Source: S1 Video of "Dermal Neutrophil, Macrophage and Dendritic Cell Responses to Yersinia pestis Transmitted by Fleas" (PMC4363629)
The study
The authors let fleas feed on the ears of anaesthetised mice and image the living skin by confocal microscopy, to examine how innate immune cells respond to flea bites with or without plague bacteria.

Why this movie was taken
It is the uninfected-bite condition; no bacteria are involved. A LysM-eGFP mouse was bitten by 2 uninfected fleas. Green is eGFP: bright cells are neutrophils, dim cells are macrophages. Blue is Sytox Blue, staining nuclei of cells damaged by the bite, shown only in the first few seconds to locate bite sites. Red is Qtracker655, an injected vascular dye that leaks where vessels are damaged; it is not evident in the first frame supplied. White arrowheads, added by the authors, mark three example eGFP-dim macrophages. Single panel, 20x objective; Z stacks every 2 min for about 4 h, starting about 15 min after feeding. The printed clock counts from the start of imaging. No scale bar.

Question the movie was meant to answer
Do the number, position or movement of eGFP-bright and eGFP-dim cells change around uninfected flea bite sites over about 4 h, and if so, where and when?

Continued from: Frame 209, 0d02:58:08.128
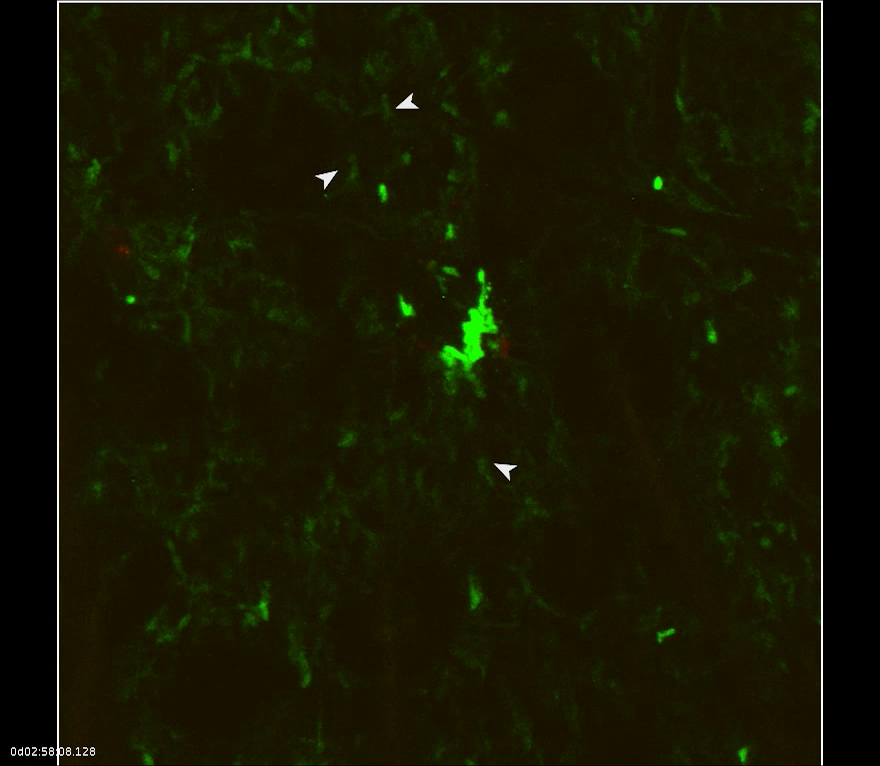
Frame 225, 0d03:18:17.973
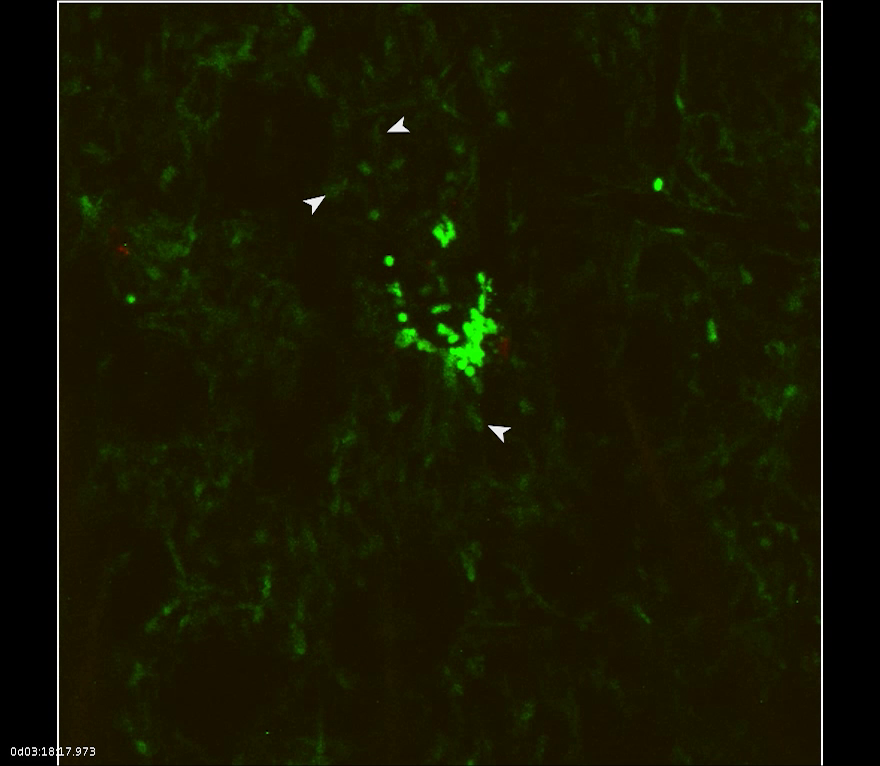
Neutrophil recruitment at the central bite enters a new wave, after more than an hour of exchange with little net growth. The neighbouring file had shrunk to one cell but refills from about 185 minutes. By 192 minutes its members stretch toward the cluster, and by 198 an arc of cells nearly joins the main mass, passing over the dye spot and the large group of dead nuclei marked at the start. Above the cluster, a lone bright cell becomes a lobed group by 188 to 192 minutes, at the edge of another group of originally damaged nuclei, suggesting a second focus of retention. Neutrophils are therefore occupying injury that they had largely bypassed. Chemoattractants released by clustered neutrophils, such as leukotriene B4, could drive this late gain, though delayed cues from dead cells or renewed supply from damaged vessels would look similar.

Two round cells below the cluster at 188 minutes are gone by 192, again fitting vessel traffic there. The other bite keeps one small round body.

All three marked macrophages move closer to the central bite. The lowest moves furthest and is now near the cluster's underside, so directed migration continues, though none has clearly joined.

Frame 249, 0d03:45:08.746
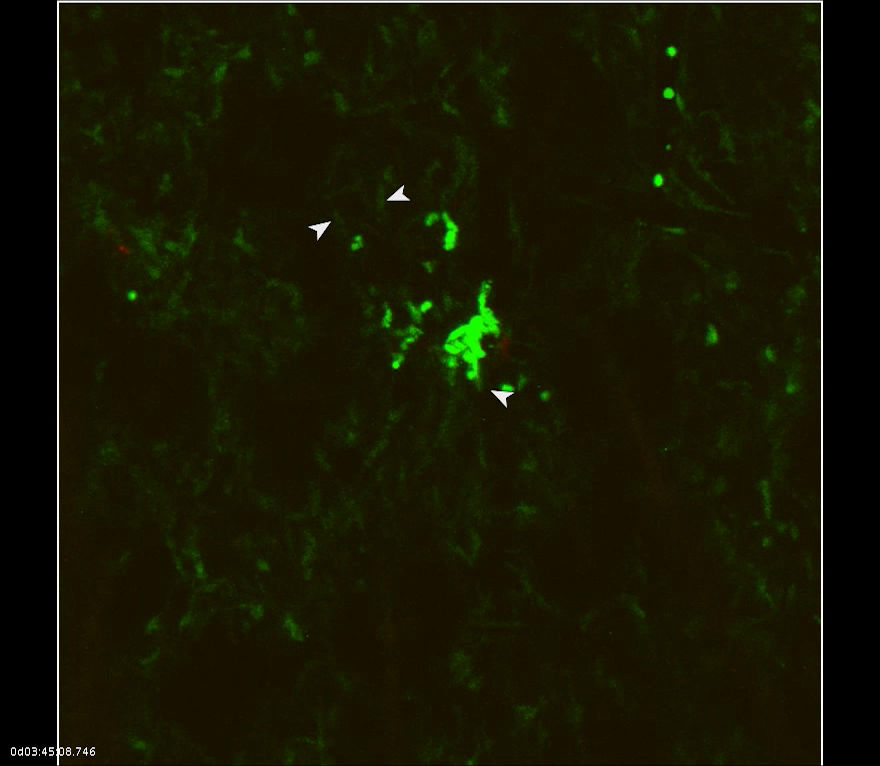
Neutrophils at the central bite return to exchange without clear net growth, so the late wave did not merge everyone into one mass. By 208 minutes the arc has broken: its innermost cells seem absorbed by the main cluster, while the outer ones crawl as a shifting side group that frays into separate bodies by 225. One bright body beyond it appears to edge away from the bite after 215 minutes, suggesting competing or fading gradients. The upper group persists, opening into a ring and then an arc, which supports a second focus of retention.

Far from the bites, two round cells appear abruptly between 222 and 225 minutes in line with a long-stationary one. A file like that fits blood-borne neutrophils in a vessel. The other bite still holds one small round body.

All three marked macrophages advance, and now an upper one travels furthest. Neither upper cell heads straight for the neutrophil cluster: both end close to small groups of originally damaged nuclei above it, as if following dead-cell cues there, though chance overlap is possible. The lowest reaches the cluster's lower edge, but the marked cells have become so faint that contact is uncertain.

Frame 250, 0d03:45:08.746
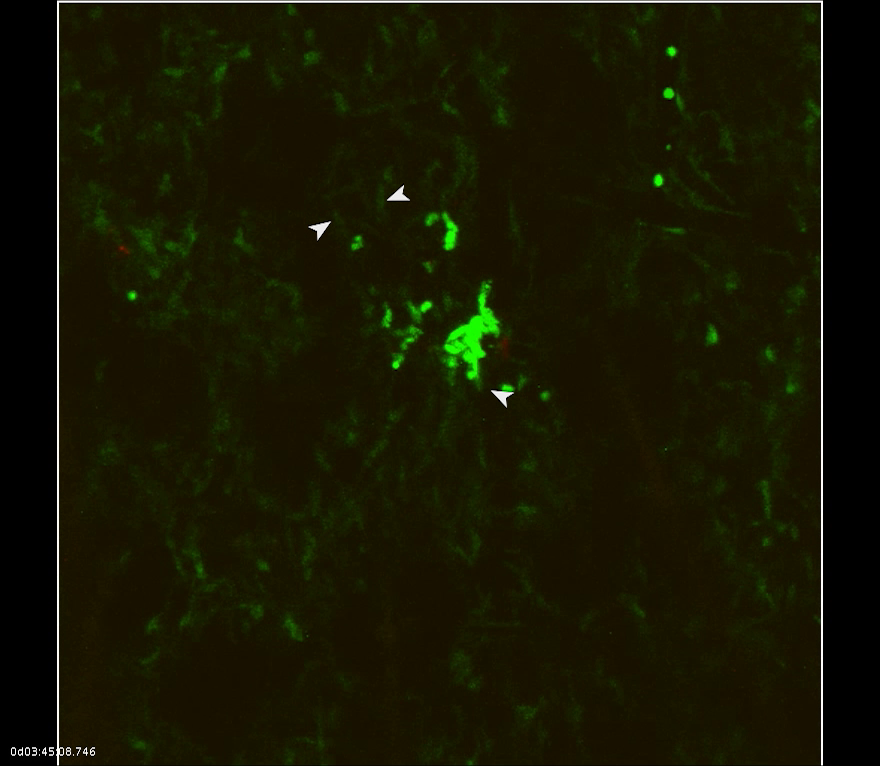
The tissue has not advanced: the clock still reads 3:45:08 and every neutrophil and macrophage keeps its place and shape, so this is a held time point and the stillness does not mean the cells have stopped crawling.

The held view shows how local the sterile response is. Neutrophils form a dense cluster at the central bite, with looser groups beside and above it, whereas the other bite still has only a small, round, long-immobile body. A flea bite alone can therefore attract and hold neutrophils, but not equally at every site, in keeping with tissue sections in which most mice bitten by uninfected fleas showed no more inflammation than unbitten controls 24 to 48 hours later (PMC4177749). Differences in vessel damage, dead-cell products or saliva probably set that threshold, and neutrophil-to-neutrophil signalling could amplify it once several cells gather.

The marked macrophages lie closer to the central bite than they began, supporting a slower directed response. Only the lowest is at the cluster's edge; the two upper ones lie beside smaller dead-cell groups above it. Because the authors chose these three as examples, they do not show how much of the macrophage population migrated, and their contact with the neutrophils remains unresolved.

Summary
Fleas kill dermal cells and damage vessels. Probably blood-borne neutrophils respond within minutes, while tissue macrophages migrate over hours. At the start, Sytox marks three dense clusters of dead cells with smaller groups between them, and Qtracker deposits reveal vessel injury. Only a few neutrophils are present, and the macrophages form a dispersed network.

Between 10 and 20 minutes, bright bodies at the central bite rise from two to about seven, beside the damaged vessel and its branch, where dye flares intermittently. They exchange and rearrange until about 60 minutes, then the gathering roughly doubles in bright area by 104, with some cells seen crawling in. This cluster persists with turnover. A second wave after 185 minutes fills side and upper groups, and by 225 the side group has loosened. Dead-cell products and neutrophil signalling probably sustain the gathering. At the other bite a motile neutrophil leaves by 23 minutes; one small round body brightens in place from about 17 minutes and never moves, so its identity as a living neutrophil is uncertain.

The marked macrophages barely move at first. The lowest sets out between about 30 and 54 minutes, an upper one by about 60, and the third after 81. By 225 all are closer to the central bite, but the upper two end beside smaller dead-cell groups.

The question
The movie answers this partly. eGFP-bright cells clearly change in number and position at the central bite: few at 10 minutes, clustered by 74, larger by 104, little larger at 178, and in several groups at 225. They crawl and exchange there, but do not accumulate at the other damaged area, so recruitment is local and variable. Sections of skin bitten by uninfected fleas also showed mild, patchy inflammation (PMC4177749).

The marked eGFP-dim cells change position directionally, beyond tissue drift. Compare 10, 74, 178 and 225 minutes: most of their approach comes after 74. Whether macrophage numbers rise at the bite is unresolved, because the authors chose the examples, the dim cells fade and bright neutrophils hide neighbours. One ear without an unbitten control cannot show how typical this is or exclude effects of imaging.

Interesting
1. Neutrophils do not rank sites by dead cells alone. The first mass covers a small dead-cell group between the large vessel's dye deposit and its branch. The denser dead-cell group beside it fills only after 185 minutes, and the two dense clusters at the other bite recruit almost none. Nearby vessel injury or clots may decide which dead cells attract. Moderately sure of the pattern, but dead cells and dye overlap and dye at the other bite recruited few. Test with platelet and fibrin labels, platelet depletion, and laser injury that spares vessels.

2. The marked macrophages start at different times, and the upper two finish beside small dead-cell groups rather than the neutrophil mass. They may seek corpses directly, or signals from neutrophils may spread slowly. Confident of the staggered starts for these three, less of their targets, because the cells are faint and unmarked from 84 to 168 minutes. Test by tracking all dim cells against retained Sytox, with neutrophil depletion or sterile needle punctures.

3. Round neutrophils line up far from the bites at 225 minutes, along a vessel Qtracker showed at 10 minutes. This suggests arrest on distant endothelium, from spreading inflammation or imaging stress. Fairly sure they are intravascular, unsure why. Test with fresh vessel label, selectin or integrin blockade, and imaged unbitten ears.

